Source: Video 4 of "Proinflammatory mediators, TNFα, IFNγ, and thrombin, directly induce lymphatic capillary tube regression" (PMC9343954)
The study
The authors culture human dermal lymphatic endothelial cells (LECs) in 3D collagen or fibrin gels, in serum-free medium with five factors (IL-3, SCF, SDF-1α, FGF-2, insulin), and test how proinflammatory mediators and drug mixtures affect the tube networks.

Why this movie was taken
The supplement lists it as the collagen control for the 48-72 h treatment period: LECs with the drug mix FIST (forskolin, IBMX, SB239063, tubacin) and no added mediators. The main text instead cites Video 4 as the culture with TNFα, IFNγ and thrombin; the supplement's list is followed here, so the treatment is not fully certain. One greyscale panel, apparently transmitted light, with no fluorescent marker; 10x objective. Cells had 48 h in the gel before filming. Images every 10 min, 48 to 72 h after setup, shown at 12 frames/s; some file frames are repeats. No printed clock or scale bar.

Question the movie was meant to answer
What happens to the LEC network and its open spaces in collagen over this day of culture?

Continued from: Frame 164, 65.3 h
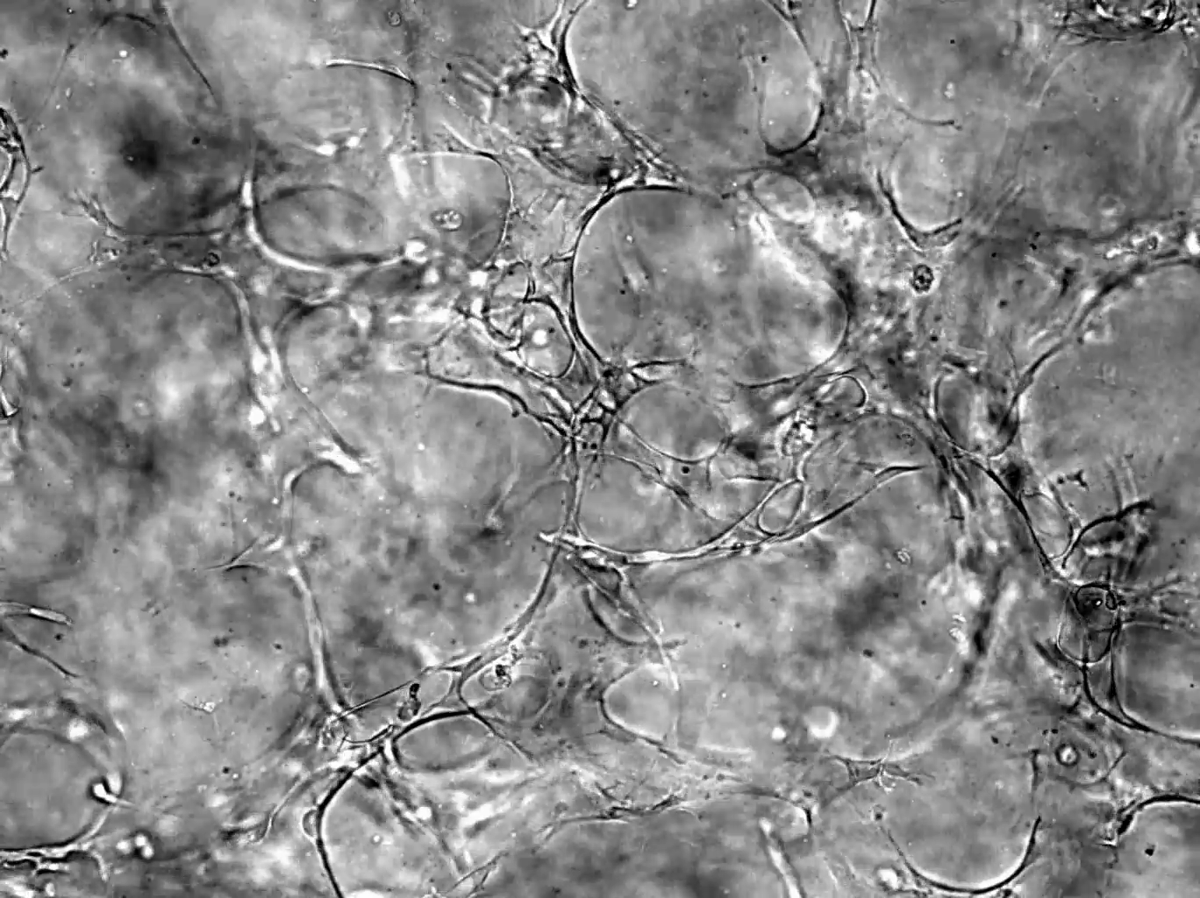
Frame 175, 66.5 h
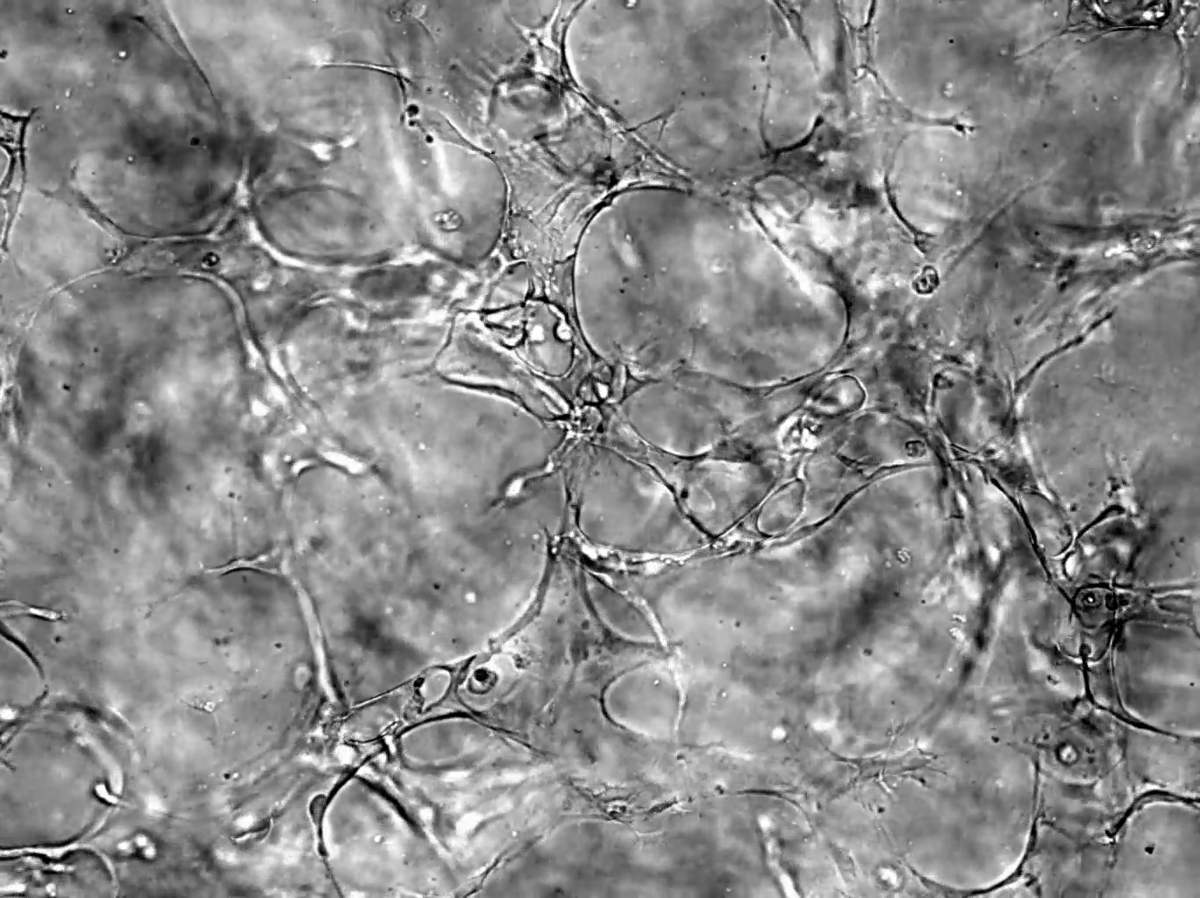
The LECs withdraw old processes into their junctions while re-forming selected links, and the large central spaces keep their size. The old bridge reconnects: the central arc's right arm reaches the right-hand cord by about 65.6 h and stays in contact at 66.5 h, forming a smooth curve. Above the small oval compartment, the flattened hook shortens to a stub by about 65.8 h and is gone by 66.5 h. The diagonal strand from the central junction instead becomes more distinct and appears to reach the central arc from about 66.1 h, probably through new adhesion.

A club-shaped process left of the junction comes into focus, then slims, its swelling shifting slightly toward the junction; it may be returning cytoplasm to the cord. At the left, the spiky cell's arm joins the lower cord's edge in a smooth arch, but the upper link I called nearly continuous is now faint, through withdrawal or defocus.

The rounded body on the lower cord shows a dark core inside a sharp rim. Condensation of a dying cell or enclosure in a vacuole could explain this. Near the top right, the U-shaped border loses part of its right wall, another local detachment.

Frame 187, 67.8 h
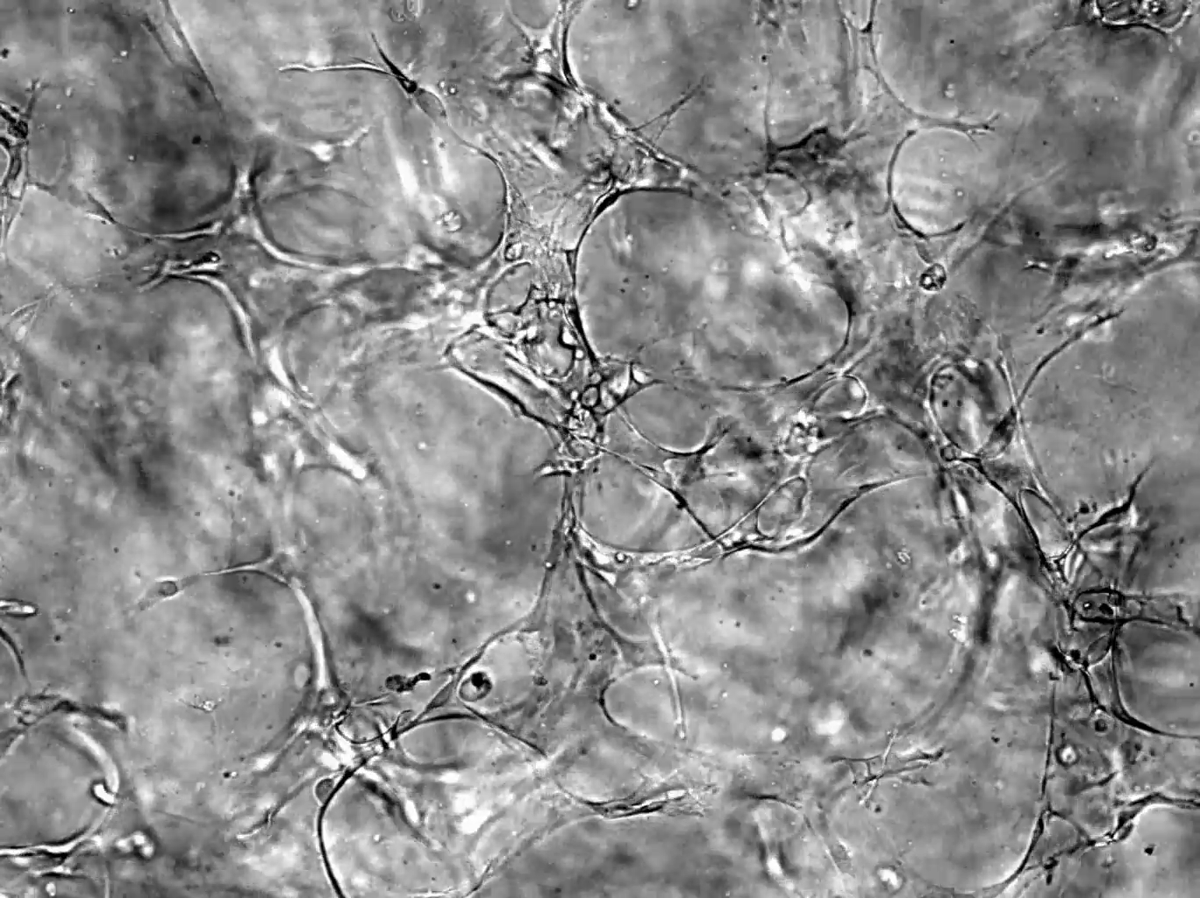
The LECs keep releasing fine links while smoothing and closing nearby borders, and the large central spaces hold their size. At the upper left, the arched cell's long arm breaks off by about 67.1 h and draws back to a frayed tip, probably because its distal adhesions gave way; the cord behind it stays in place. The club-shaped process beside the central junction lasts until about 67.5 h, then is nearly gone by 67.8 h, which supports the idea that it was being taken back into the cord.

At the upper right, a curved edge extends upward and joins the strand above, forming a nearly complete ring. The right-hand cord also gains a clearly bounded oval, possibly an early lumen, although focus helps reveal it. On the lower cord, the small ring collapses by 66.7 h into a dark, granular clump, so it was not a stable lumen. The spiky left-hand cell lengthens an arm with a swollen tip, perhaps carrying cytoplasm forward as it probes.

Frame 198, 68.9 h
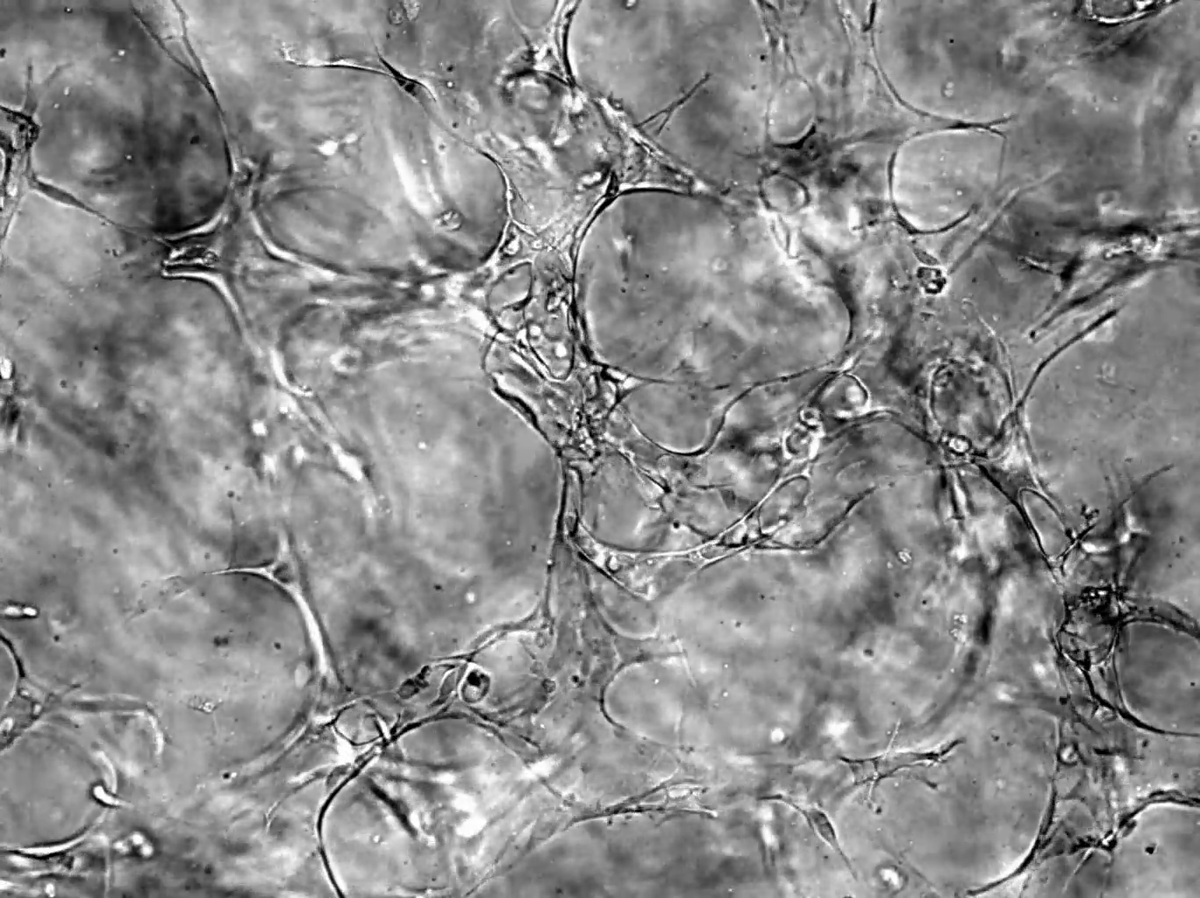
The LECs release several fine links and smooth neighbouring borders, and the large central spaces still hold their size. The old bridge parts again: after about two and a half hours of contact, its longest since 53.9 h, the central arc's right arm lets go of the right-hand cord by about 68.3 h and draws back, leaving at most a faint thread, while the cord stays in place. Longer contact still did not make a lasting junction. The diagonal strand that seemed stabilised at 66.5 h now breaks up before reaching the central arc, so its adhesion did not last. Just above, a ragged edge becomes a smooth U that runs into the large space's lower wall, probably as cells spread and align along it.

The spiky left-hand cell's long arm fades at its swollen tip and begins to shorten, so the swelling I read as advancing cytoplasm may instead be material being reclaimed. On the right-hand cord, the oval keeps its outline but looks less clear inside, leaving a lumen unproven. At that cord's lower end, a box-shaped loop condenses into a dark, granular clump, perhaps as cells round up or collapse around it, although focus also shifts there.

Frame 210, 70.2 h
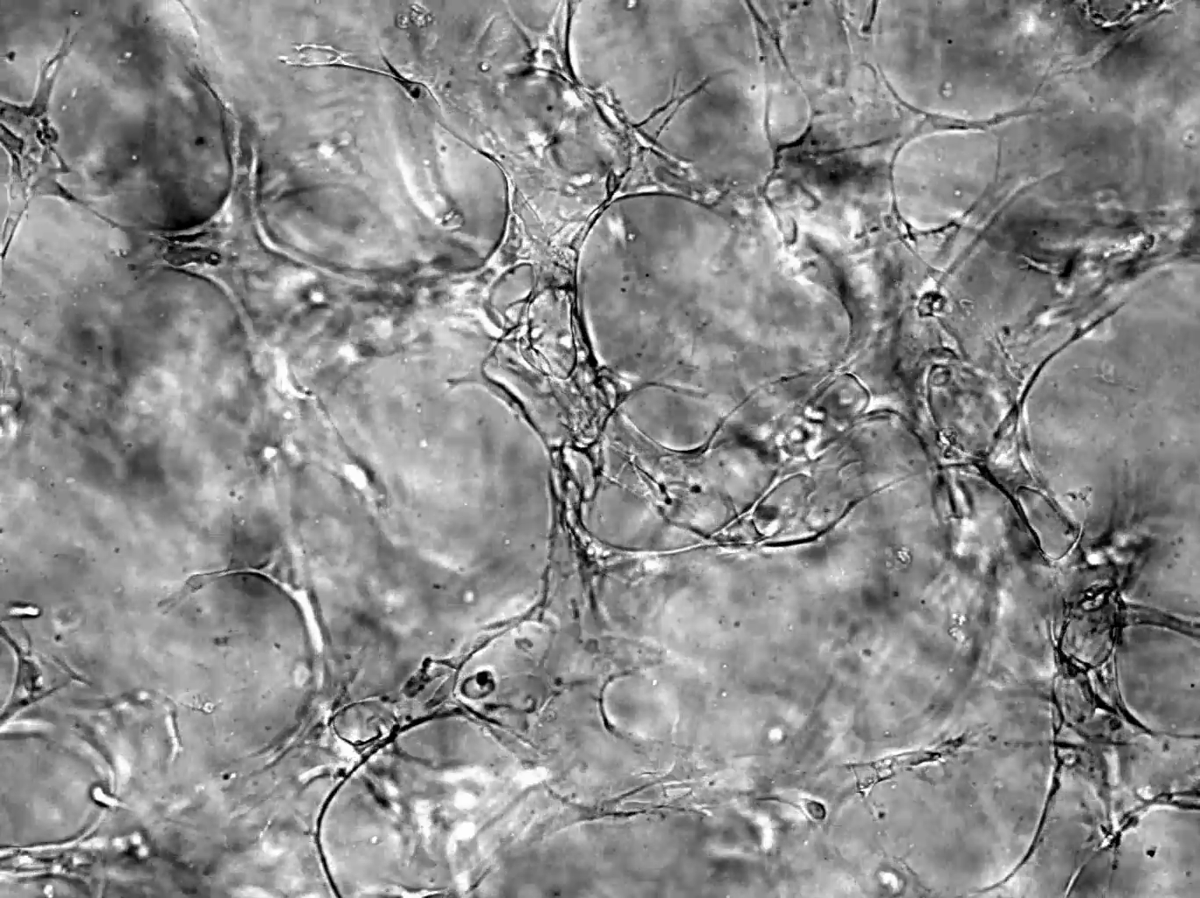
The LECs trade a thin sheet for longer cord borders, and the large spaces keep their size. Below the central junction, the web between the descending strands fades from about 69.6 h and is mostly gone by 70.2 h, while the vertical cord above becomes thicker, beaded and two-edged. The cells have probably withdrawn the sheet and moved its cytoplasm upward, though a focus change may contribute.

The central arc's right arm sends a fine line back to the right-hand cord, reaching it from about 69.6 h and still there at 70.2 h, so the old bridge is restored as a thread. Farther right, the smooth arched wall between the right-hand and upper-right cords holds its shape, with its dark free strand ending at nearly the same place throughout; this border is now stable while finer links turn over.

The right-hand cord's lower end exchanges its spiky tip for a rounded, closed outline, perhaps separating from the dark clump, which opens into loops; its earlier condensation was therefore not lasting collapse. Near the top, one small ring opens into a hook, so it was not a stable lumen.

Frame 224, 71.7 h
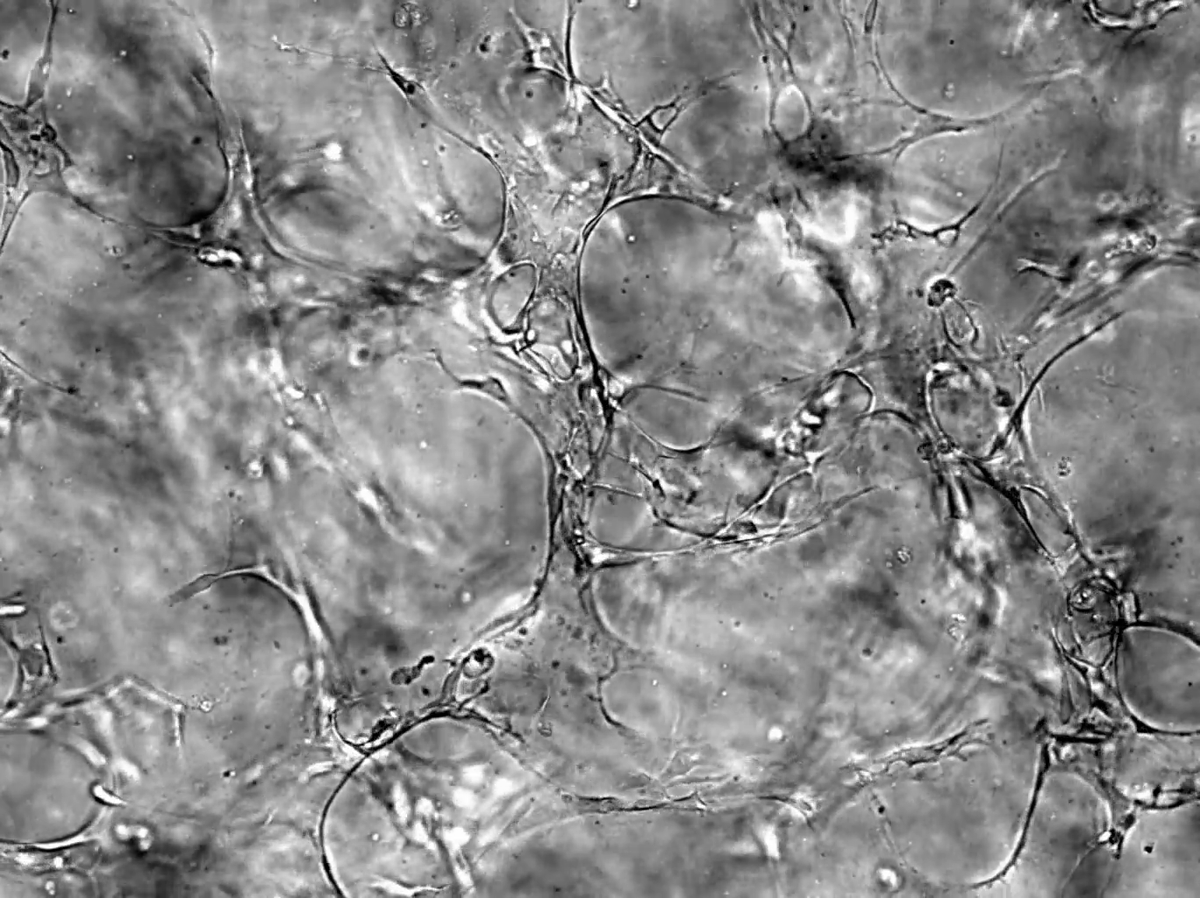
The LECs re-extend a border below the central junction while giving up other contacts, and the large central spaces stay open. The right descending strand lengthens from about 70.9 h into a smooth curve that meets the hook-shaped edge beneath. The granular area beside it suggests spread cytoplasm, so the sheet I called withdrawn had probably thinned or gone out of focus. On the junction's left side, strands now form one long arch, probably as cells align along the space.

The central arc's right arm loses the right-hand cord again by about 71.2 h, so the threadlike bridge was brief. The upper-right ring also opens, leaving a beaded strand with an upward spike, which argues against a stable lumen. The right-hand cord's closed oval runs into the dark clump again, so my suggested separation did not last.

Near the end of filming, the network persists through constant turnover of weak links without general collapse, which fits FIST but cannot confirm the treatment.

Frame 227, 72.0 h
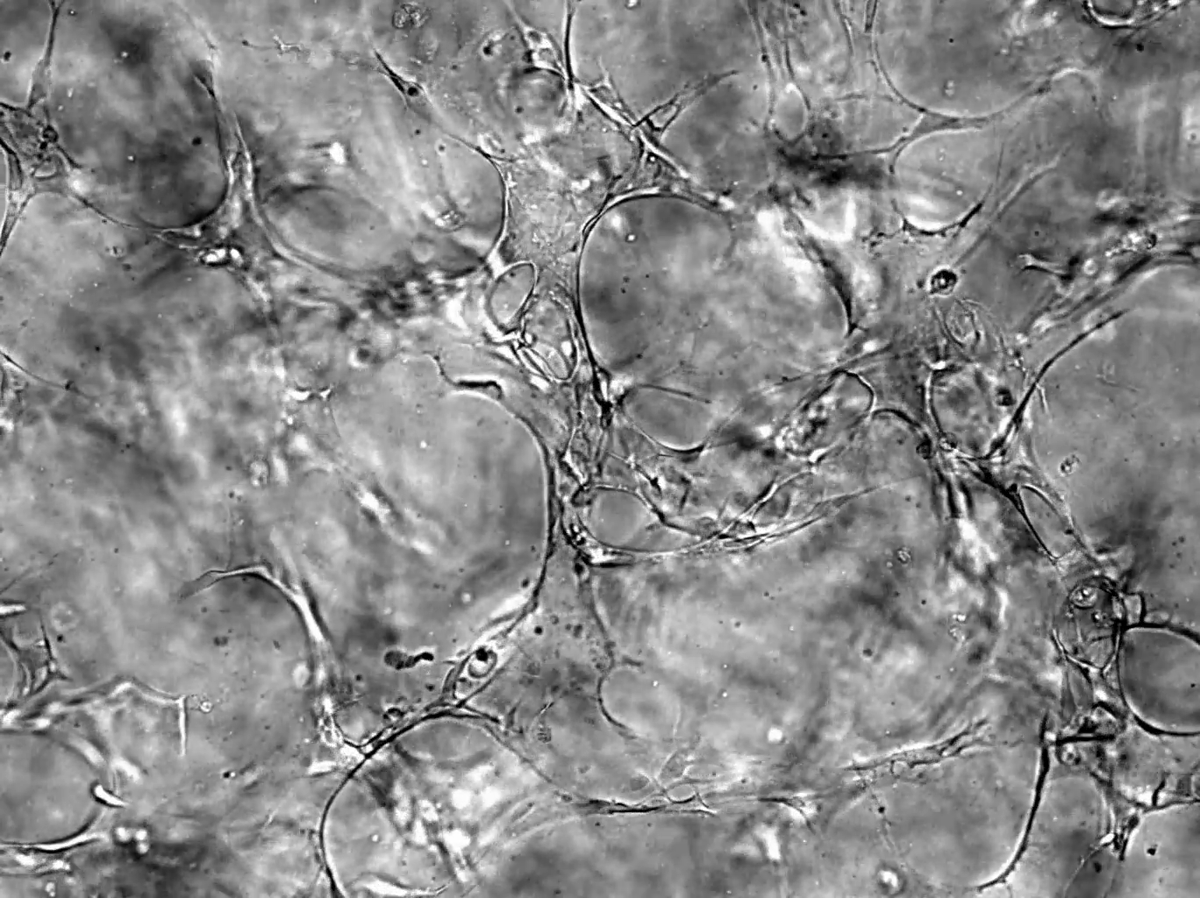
The LECs end the day still remodelling fine borders around large spaces that have not collapsed. At the upper right, the beaded strand and its spike smooth into a U that again meets the strand above, nearly closing the ring, so the opening I reported at 71.7 h was brief. Cells probably spread along that edge and renewed contact, but a lumen remains unproven.

Below the central junction, the descending strand straightens, keeps its meeting with the hook-shaped edge and puts out a short spur there from about 71.8 h. The small oval beside the junction gains a more continuous border. The far-left arched cell thins its broad tip into a frayed end, probably by withdrawing cytoplasm.

Over the 24 h, the main cords and large spaces largely persist while weak links break and re-form. This fits well-anchored cords under modest contractile pull, as FIST might produce, but one unlabelled movie cannot separate lumens from enclosed gel or confirm the treatment.

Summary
LECs in collagen hold a branching network together by anchoring cords to the matrix while fine processes test new contacts. In other endothelial work, integrins, actomyosin, microtubules and VE-cadherin junctions do this; none was labelled here. At 48 h the cords were spiky and strands crossed several spaces. A forked divider of the upper central space let go at its top by 49.4 h and withdrew by 52.0 h, and by 66.5 h that space was smooth-walled and rounded. One bridge from the central cords to the right-hand cord parted at about 50.1 h, rejoined by 52.4 h, failed by 52.7 h, rejoined at 53.9 h and failed by 55.0 h. It touched again at 60.6–61.3 h, held from 65.6 to about 68.1 h, returned as a thread at 69.6–70.4 h and was lost by 71.2 h. Farther right, a smooth arched wall formed by 65.2 h and lasted. Turnover continued to 72.0 h. The lower cord's arc, prominent at 53.5–60.0 h, had largely faded or left focus, but the main central and right-hand cords persisted.

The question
Mostly answered for this field. The network persists, and its major spaces do not collapse. They become simpler: the upper central space loses its divider within a nearly fixed outline, the left-central space gains a long, continuous wall, and the far-right space gains an arched one. Small loops are less durable: several closed, opened or reshaped. This fits maintenance and possible merging of lumens, with modest contractile pull; endothelial tubes without pericytes are known to keep widening and shortening (PMC9441561). In Video 5, listed as FIST plus TNFα, IFNγ and thrombin, cords break up and become granular clumps by about 63 h. Nothing like that happens here, which supports the supplement's control label over the main text's. However, protection by another drug mix would also look intact, there is no FIST-free culture to credit FIST itself, and one unlabelled focal plane cannot separate lumens from gel.

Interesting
1. The same bridge repeatedly broke and reconnected, once for about two and a half hours. Cells may return along a stable collagen track or membrane tether, with junctions that fail to mature. Endothelial cells can remodel within existing matrix-free tunnels without further MT1-MMP activity (PMC9441561), which would make such returns easy. Fairly sure of the cycling, though depth overlap could mimic contact; unsure of the cause. Test with VE-cadherin and actin reporters, collagen reflection imaging and z-stacks.

2. Cell edges became smooth arcs around spaces as strands inside disappeared. Edge tension between anchors, or fluid pressure in a lumen, could shape them. Fairly sure of the smoothing, unsure of the force. Test by laser-cutting an arc, inhibiting myosin and microinjecting dextran to test enclosure.

3. One dark granular body can be followed in the lower cord from 48 to 72 h. A round, clear compartment swelled beside it at about 52–54 h, stood apart as a ring and faded after about 57 h; later the body again lay as a dark core within a sharp rim. A LEC may have enclosed a dying neighbour in a vacuole, or this may be a dying cell. Fairly sure it is one body, unsure what it is. Test with caspase, membrane and lysosome reporters tracked in 3D.

